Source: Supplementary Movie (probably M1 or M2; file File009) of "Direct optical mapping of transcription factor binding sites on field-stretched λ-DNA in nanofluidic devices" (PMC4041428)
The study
The authors build fused-silica devices in which shallow nanoslits (60 nm deep, 10 µm wide, 200 µm long) connect 1 µm deep microchannels, and use them to image single bacteriophage λ-DNA molecules (48.5 kb) in vitro, with the aim of locating bound E. coli RNA polymerase.

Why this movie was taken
It tests how DNA carrying a bead at one end behaves at the junction between microchannel and nanoslit under a small DC electric field (about 500 mV/cm in the text). DNA is stained with YOYO-1 (green); streptavidin fluospheres (magenta, 40 nm in the related figure) are coupled to the biotinylated 3′ end. The printed label mentions only end-labelled DNA, so polymerase is probably absent. Single-view epifluorescence, two colours overlaid; text covers the upper part of early frames. Frame interval, scale, and times of any field switching are not given.

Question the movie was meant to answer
What happens to the position and shape of bead-labelled DNA molecules at the micro-nano junction under the applied field?

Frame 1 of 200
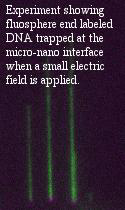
The system is single λ-DNA molecules in vitro, each 48.5 kb and made visible by intercalated YOYO-1, with a streptavidin fluosphere coupled to the biotinylated 3′ end. DNA's phosphate backbone is negatively charged, so a field pulls every segment toward the anode. A free molecule would recoil into a coil or drift through, but one held at an end is drawn out against its entropic elasticity. The experiment asks whether the bead supplies that hold where the 1 µm microchannel narrows to the 60 nm nanoslit.

Three molecules, or small bundles, are already extended in parallel, which suggests the field is on. Their lower ends share one line, probably the slit mouth, and fluosphere signal sits at that end, most clearly on the middle and right strands, as expected if beads are held there while DNA trails into the slit. A 40 nm bead nominally fits a 60 nm slit, so clustering or wall interactions may contribute to the trapping.

The left strand is shorter, perhaps broken or less stretched. YOYO-1 signal is strongest near the beads, although a single end-tethered chain should be most stretched, hence dimmest, there; overlapping molecules, uneven dye or blurred, fluctuating free ends could explain this.

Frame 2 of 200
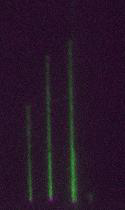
The DNA appears to be in steady state: electric pull on the charged backbone balances the chain's entropic recoil, while something at the base keeps each molecule from moving on. All three strands keep their anchored ends on the same line, with fluosphere signal clearest at the middle strand's base, and no retraction or release is visible.

With the caption gone, the free ends can be compared. The middle strand reaches about nine-tenths of the right strand's extension, the left only about six-tenths. Intact λ-DNA molecules held by one end in the same field should extend similarly, so the left is probably a sheared fragment, although local field differences or a fold could contribute.

The right strand brightens rather abruptly over roughly its lowest third, which favours overlapping or folded DNA there over a single evenly stretched chain. Faint tips fit thermal fluctuation of the free ends, where tension is lowest.

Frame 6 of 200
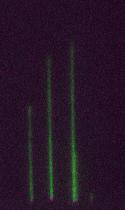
The tethered DNA holds its force balance: extension of all three strands varies by no more than the flicker between neighbouring frames, and their bases stay on the same line with no slippage or release. A steady field and hold at the junction would produce this. Fluosphere signal at the middle and right bases fluctuates in strength, but its position gives no sign of a bead passing into the slit.

The right strand's brightness step also persists about a third of the way up, where the strand broadens mainly on one side. The field would tend to pull out a loose fold, so a second, shorter molecule lying alongside and held at the same base is now more likely, though a pinned loop remains possible. This "strand" is therefore probably at least two DNA molecules. A small, faint YOYO-1 patch beyond it, near the shared base line, also persists and may be a short fragment.

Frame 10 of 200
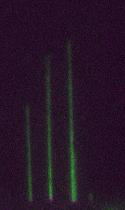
The anchored molecules keep their force balance, and DNA now seems to be arriving from the microchannel. A diffuse YOYO-1 glow appears below the shared base line, beyond the small faint patch. It is probably one or more loosely coiled molecules, out of focus in the 1 µm deep channel and carried toward the junction by the same field, though a single frame cannot show its direction.

All three strands keep their lengths and the slight, shared lean they have had from the start, which most likely marks the local field direction in the slit. In this frame their bases shift sideways together by the same small amount, so most of the displacement is image drift rather than drag on the DNA. The left and right free ends swing a little further than usual and the middle one does not, as independent thermal motion would give; the glow's arrival has no clear effect on them.

A bright fluosphere appeared briefly at the junction level on the opposite side, with no strand attached, and was gone a frame later, so it was probably an unbound bead passing in the channel.

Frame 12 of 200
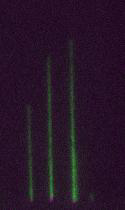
Untethered DNA probably crosses the junction while the anchored molecules stay put. One frame earlier, the diffuse YOYO-1 glow in the channel had drawn to a point at the slit mouth beside the small faint patch, and a very faint streak ran from there past the tethered free ends; both are now gone. This fits a coil being funnelled in and sweeping through the slit within an exposure or so, with no fluosphere visible to stop it, and it strengthens the earlier guess that the glow was DNA approaching. A second glow lay beside the left strand's base in that same earlier frame and has also vanished. A weaker trace between the left and middle strands hints that this DNA crossed too, but it is close to background.

The three held strands keep their lengths, base line and lean, so the arrivals neither dislodged nor visibly joined them. The streak runs roughly parallel to the strands, which supports the lean as the local field direction.

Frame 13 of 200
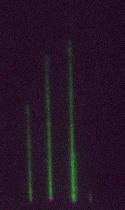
The held DNA stays in force balance, swinging a little about its anchored ends without being pulled further out or let go. All three strands keep their lengths to within the usual flicker, and their bases remain level with each other. A slight sideways shift shared by the bases and the small faint patch is probably stage or image drift, not beads slipping along the slit mouth.

The free ends of the middle and right strands move beyond that shift, in the direction they already leaned, and the middle one moves most. The left, shortest strand barely swings. Sideways motion without a length change fits a held chain in a wide slit, where little restores its direction except the pull along the field. Two tips moving the same way could mean a brief change in flow or field, but over the frames so far the three free ends have swung almost independently, so coincident thermal motion is the simpler reading.

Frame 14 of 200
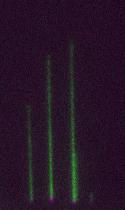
The held DNA swings back toward its earlier line, so the sideways excursion in the last frame was brief and reversible. The free ends of the middle and right strands return by similar amounts, beyond a small shift shared by the bases and the small faint patch, which is probably drift again. The left strand hardly swings relative to its base. All three keep their lengths, so the pull along the field and the hold at the junction probably did not change. Thermal swinging of two long chains about their anchors is enough to explain this; a short-lived local change in flow would look the same in only two tips, and a lasting change now looks unlikely.

The right strand's thick lower part still ends about a third of the way up. Its extra DNA, which stood out on one side before, now overlaps the long strand more evenly. That fits a shorter companion molecule moving somewhat independently, though a pinned loop could also do this.

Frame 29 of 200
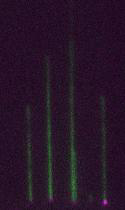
A bead-labelled DNA molecule has just been caught at the junction, the clearest sign yet that the fluosphere provides the hold. One frame earlier a YOYO-1 glow lay in the channel at this place; now a fourth strand lies in the slit beyond the small faint patch, with a bright fluosphere at its base close to the shared line. The DNA probably threaded in from the channel, where the field pulled the flexible chain through until the bead stopped at the mouth. The DNA that seemed to cross earlier without a visible bead was not retained. Only later frames can show whether this hold lasts.

The newcomer reaches about two-thirds of the right strand's extension at once, so it is either a sheared fragment or still unfolding. Its weak, fairly even YOYO-1 signal suits a single chain. Its bead outshines the older ones, perhaps because it is less bleached or a cluster.

The left and middle molecules keep their lengths and anchored ends. The right strand may be starting to go: its lower part is dimmer by about a fifth, and a very faint streak runs on beyond its tip along the same line. That is what a long chain would leave if it came free late in this exposure and slid into the slit. A separate free molecule passing could make the streak, but would not explain the dimming.

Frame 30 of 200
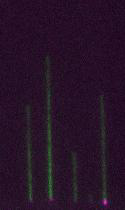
The longest DNA molecule has lost its hold or been cut low down, and the field has swept it away. Where the right strand stood, only a short, faint strand remains, with its base still on the junction line and its tip at the old brightness step. Its signal about equals the height of that step, so the thick lower part was one long chain plus this short companion, held at the same place; the pinned loop is now unlikely.

The last exposure probably caught the departure: the right strand had dimmed by about a quarter of what was then lost, and a faint streak led on from its tip into the slit. The long chain therefore moved off along the field essentially whole, freed at or near its base. The weak fluosphere signal at that base has fallen to background too, so the bead may have slipped into the slit or detached and drifted off; YOYO-1 photodamage close to the bead would look the same. The short companion keeps its hold without a visible bead.

The other three strands keep their lengths and bases, so the field probably did not change. The newcomer is still held and has not lengthened, which slightly favours a fragment.

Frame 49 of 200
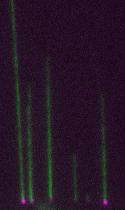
A second bead-labelled DNA molecule has been caught at the junction, and the first newcomer is still held, which strengthens the case for the fluosphere as the anchor. Two frames ago a YOYO-1 glow lay at the mouth beside the left strand and a faint strand reached only partway up from it, so that exposure probably caught the chain threading in. By the next frame a bright fluosphere sat on the shared base line with its DNA running out of view, at least a third longer than the middle strand. It could be intact λ-DNA beside shorter fragments, or molecules joined through λ's cohesive ends, so the earlier assumption that the middle and right strands were full-length is no longer safe.

In the same frame the left strand came to reach over a fifth further, and it brightened below its old tip, which remains as a step. Unfolding alone should not add YOYO-1 signal, so another molecule has probably lodged alongside it, perhaps from the same arrival. A channel glow nearer the middle strand may be more DNA approaching.

The earlier newcomer has not lengthened over twenty frames, favouring a fragment. The middle and short strands also keep their lengths, so the pull probably did not change.

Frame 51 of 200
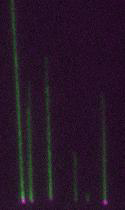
The newly caught long molecule is still held, and its YOYO-1 signal keeps rising while the fluosphere stays on the base line. The rise is gradual, about a quarter over two frames, and runs along the whole visible strand, so a single second molecule lodging beside it is not the obvious cause. A pulled-out chain should dim as it thins. More dye binding once the chain is taut could brighten it, since tension is known to slow YOYO-1's release from DNA (PMC4557362), provided free dye and enough tension are present here; slack DNA or further molecules feeding in remain possible.

The channel glow beside the middle strand's base vanished within one frame. That DNA may have crossed the slit or drifted off, but no streak or new strand shows its fate, and it lay too far from the long strand to be clearly the source of the added signal.

The middle strand's free end swings slightly toward the left strand while its base stays put and the rightmost molecule hardly moves, so thermal motion is more likely than a shared change in field. The other strands keep their lengths and holds.

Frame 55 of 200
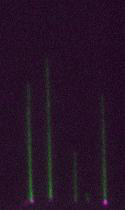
The longest DNA molecule has lost its hold after only about seven frames, while the shorter ones stay tethered. The long strand is gone, leaving no stump, so it was probably freed at or very near its bead and swept away by the field. One frame earlier its YOYO-1 signal had already dropped by about a seventh and its fluosphere by over a third, so the release probably began late in that exposure. Now only a faint, diffuse fluosphere smear remains near its old base. If this is the same bead, defocused in the channel, then the end link failed or the DNA was cut beside it, rather than the bead slipping into the slit.

Both losses so far took the longest strand in view. Electric pull adds up along the chain, so the longest molecule loads its anchor most; chance or photodamage, which also scales with length, remains possible.

The left strand keeps its extended length, so its added DNA is held independently. Its base also stays brighter in fluosphere signal than before the double arrival, so the molecule that lodged there probably brought its own bead. The others are unchanged, arguing against a field switch.

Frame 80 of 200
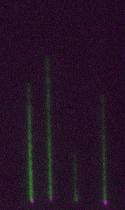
The tethered DNA stays in force balance, while a small DNA fragment moves along the slit mouth. The small faint YOYO-1 patch sits apart from the short strand at first, then shifts sideways over roughly ten frames until it merges with that strand's base, where it stays as a brighter foot. The field pulls along the slit, so the sideways motion was probably thermal hopping or a weak cross-flow along the step. This means the patch was not fixed to the wall, and whatever holds it can slide. It may be entangled with the short strand, or merely beside it.

The left strand's brightness step, near its old tip, is now clearer and persists, supporting two molecules of unequal length held together. Its YOYO-1 signal also climbs gradually by about a third with its tip fixed, while the rightmost strand stays level, so DNA or dye is being added there without further extension. The fluosphere smear beside its base vanished within two frames, as expected if the freed bead drifted off in the channel.

All four strands keep their lengths and holds, so shorter chains outlast the lost long ones. The rightmost bead dims, probably by bleaching.

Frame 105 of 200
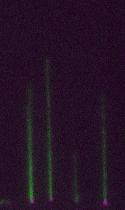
The tethered DNA keeps its force balance: for about twenty-five frames all four strands hold their extension and anchored ends, with only small swings of the free ends. Fluosphere signal stays at the bases of the left, middle and rightmost strands, so none of these anchors has visibly slipped into the slit. This long hold suggests that, at this field, the pull on these shorter chains stays below what their anchors can bear.

The short strand still carries a brighter foot where the small patch merged with it, so that fragment has probably lodged there. The strand itself keeps its length and changes in brightness by no more than the flicker, though its signal is low, so there is no sign of cutting. Its own base shows no fluosphere above background, so something other than a visible bead holds it.

A weak YOYO-1 glow appears near the junction beyond the left strand, is absent in between, and then reappears. It is probably DNA passing or fluctuating in the channel, but no new strand or streak shows capture or crossing.

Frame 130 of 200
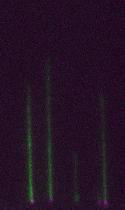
A small DNA fragment, probably with a fluosphere, has been caught at the junction beside the base of the rightmost DNA molecule. A bright YOYO-1 glow lay in the channel between the short and rightmost strands about midway through the interval. About five frames later a compact YOYO-1 spot appeared within two frames at the mouth, on the side facing the short strand, and it has stayed there for a dozen frames. Fluosphere signal broadened there at the same time and now looks double. No long strand accompanies it, and the rightmost strand neither brightens nor lengthens, so the DNA is either a short piece or still balled up at the mouth. The glow may have been its source, but its path is not seen, and the original bead could also have been a cluster that loosened.

A fluosphere that follows so little DNA would suggest that the mouth, or the bead already there, can stop a bead without a long chain pulling on it. A fainter fluosphere near the left strand's base came and went, probably passing in the channel.

All four DNA molecules keep their lengths and anchored ends, so the force balance is undisturbed. The glow beyond the left strand faded without visible capture.

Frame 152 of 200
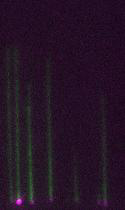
Bead-labelled DNA is again being caught at the junction. A YOYO-1 glow lay in the channel beside the left strand at frame 144, and at frame 145 a long strand with a very bright fluosphere at its base stood there at full extension. Its YOYO-1 signal starts almost even along its length and climbs gradually by about half to frame 152, mostly toward the bead, with the tip fixed. No sharp step appears, so a second molecule is not needed; tension-favoured dye binding (PMC4557362) or slow feeding of DNA could add signal this way. A fainter strand appeared on its far side, half-formed at frame 151 and complete at 152, again just after a channel glow. It has no clear bead, so it may carry a dim one, snag at the mouth or be in transit.

The two new free ends reach nearly the same extension, slightly beyond the middle strand and close to the lost right strand. Intact λ-DNA monomers under one field should match like this. The much longer molecule at frame 49 is then more likely to have been joined DNA, though faint tips make lengths uncertain.

The four older strands keep their lengths and holds. The middle and rightmost are dimmer than before, which suggests bleaching, and the rightmost fluosphere signal stays double.

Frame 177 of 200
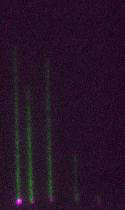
Two tethered DNA molecules are lost separately while four others stay in force balance, so single anchors are failing without a field switch. The faint strand beyond the bright-bead molecule gained YOYO-1 signal after frame 152, then let go at frame 163. In that frame it is about a quarter dimmer and a streak leads on past its tip to the edge of view; by 164 it is gone. The chain was therefore probably released near its base and slid into the slit along the field. It had stayed about twelve frames without a visible fluosphere, so it was probably snagged or dimly labelled, not simply in transit.

The rightmost molecule, held since about frame 29, went the same way: at frame 176 it dims by about a third with a faint trace beyond its tip, and by 177 it has disappeared, with the fluosphere at its base. Joint loss fits the bead slipping into the slit with its DNA, but a detached bead drifting off would look the same. The spot beside it remains, weakly, with a trace of YOYO-1, supporting a separate object carrying a small fragment.

This lost molecule was shorter than three that survive, so length alone does not set the release order, as the earlier losses suggested. Bead size, wall contact or accumulated photodamage may matter too.

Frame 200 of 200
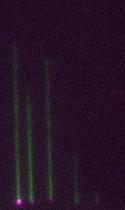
The surviving DNA stays in force balance to the end of the movie, with the electric pull on each backbone still matched by chain elasticity and a hold at the junction. All four strands keep their bases on the shared line and their extension to within flicker. The left strand's tip is faint, so it can look shorter in single frames, but it shows no lasting loss of DNA. Fluosphere signal widened briefly at the middle strand's base and then returned to normal, probably a bead passing in the channel.

The bright fluosphere has now held its DNA for over fifty frames without entering the slit, and the left and middle molecules have lasted the whole movie. The spot beside the lost rightmost molecule keeps a trace of YOYO-1 while its fluosphere signal fades to background, which supports a small fragment still lodged at the mouth.

Overall, the movie supports beads as anchors at the micro-nano junction, but imperfect ones: several molecules escaped. The short strand persists without a clear bead, so snagging or a dim bead can also hold DNA. With no visible field-off recoil, anchor strength remains untested.

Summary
Stained λ-DNA is drawn into the slit by a field acting along its charged backbone, while a hold at the mouth stops one end. Electric pull then balances entropic recoil, leaving the chain extended with a fluctuating free end. Three strands were already held at frame 1, the right one probably a long chain plus a short companion. Untethered DNA probably swept past at frame 11. Bead-bearing molecules were caught at frame 29, at frames 47–48 and at frame 145, each just after a YOYO-1 glow in the channel; a short fragment, probably with a bead, lodged at 117–118 and a strand without a clear bead at 151–152. Holds also failed: the longest original molecule at frames 29–30, the very long newcomer at 54–55, the strand without a clear bead at 163–164, and the rightmost molecule with its bead signal at 176–177. In three of these losses the last exposure shows the strand dimmed and a faint streak leading on from its tip, so chains probably slid into the slit along the field. Neighbours kept their lengths each time, so separate anchor failures are likelier than field switching. The left and middle strands lasted throughout. Only frame numbers are available, so real durations are unknown.

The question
The movie answers partly. Under the applied field, DNA stays anchored at the junction and extends into the slit, with its base on a shared line. Frames 29, 48 and 145–200 show this best, because new strands have a bright fluosphere at that line; probable passage without a visible bead at frame 11 agrees. The hold is imperfect, as the four losses show, and the short strand persists without a clear bead, so snagging or a dim bead can also hold DNA. Companion movies of the same paper add partial controls. In one passivation test, λ-DNA with no end label mentioned gathers at the mouth and crosses as brief streaks without being held extended. In others, end-labelled DNA in polymerase experiments retracts when the field is lowered or switched off and extends again when it returns. Those fields may differ from this one, and anchor strength is still unmeasured.

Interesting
First, YOYO-1 signal rises toward the anchor, although tension there should thin a chain most. Strands of different length follow nearly the same profile when measured from their free ends, so hidden companions alone are unlikely. Newly caught long strands start almost even and brighten over about five to fifteen frames with no visible lengthening. Tension slows YOYO-1's release from DNA (PMC4557362), so extra dye on the most stretched segments is possible if free dye and enough tension are present. The gradient is clear, its cause uncertain. Varying the field, washing out free dye and using a covalent label would test it.

Second, tethered sites seem to gather DNA. The left strand gained length, signal and probably a bead at frame 48, and a small patch slid along the mouth to the short strand's base between frames 55 and 80. Entanglement, sticky beads or λ cohesive-end joining are possible. I am moderately confident of the gathering, not the mechanism. Two-colour DNA mixtures and blocked cohesive ends would test it.

Third, hold times differ: two of the longest strands left early, yet the rightmost left before longer ones. Load, bead size and YOYO-1 photodamage may compete. With few losses, confidence is low. Varying field, illumination, oxygen scavenging and bead diameter would separate them.

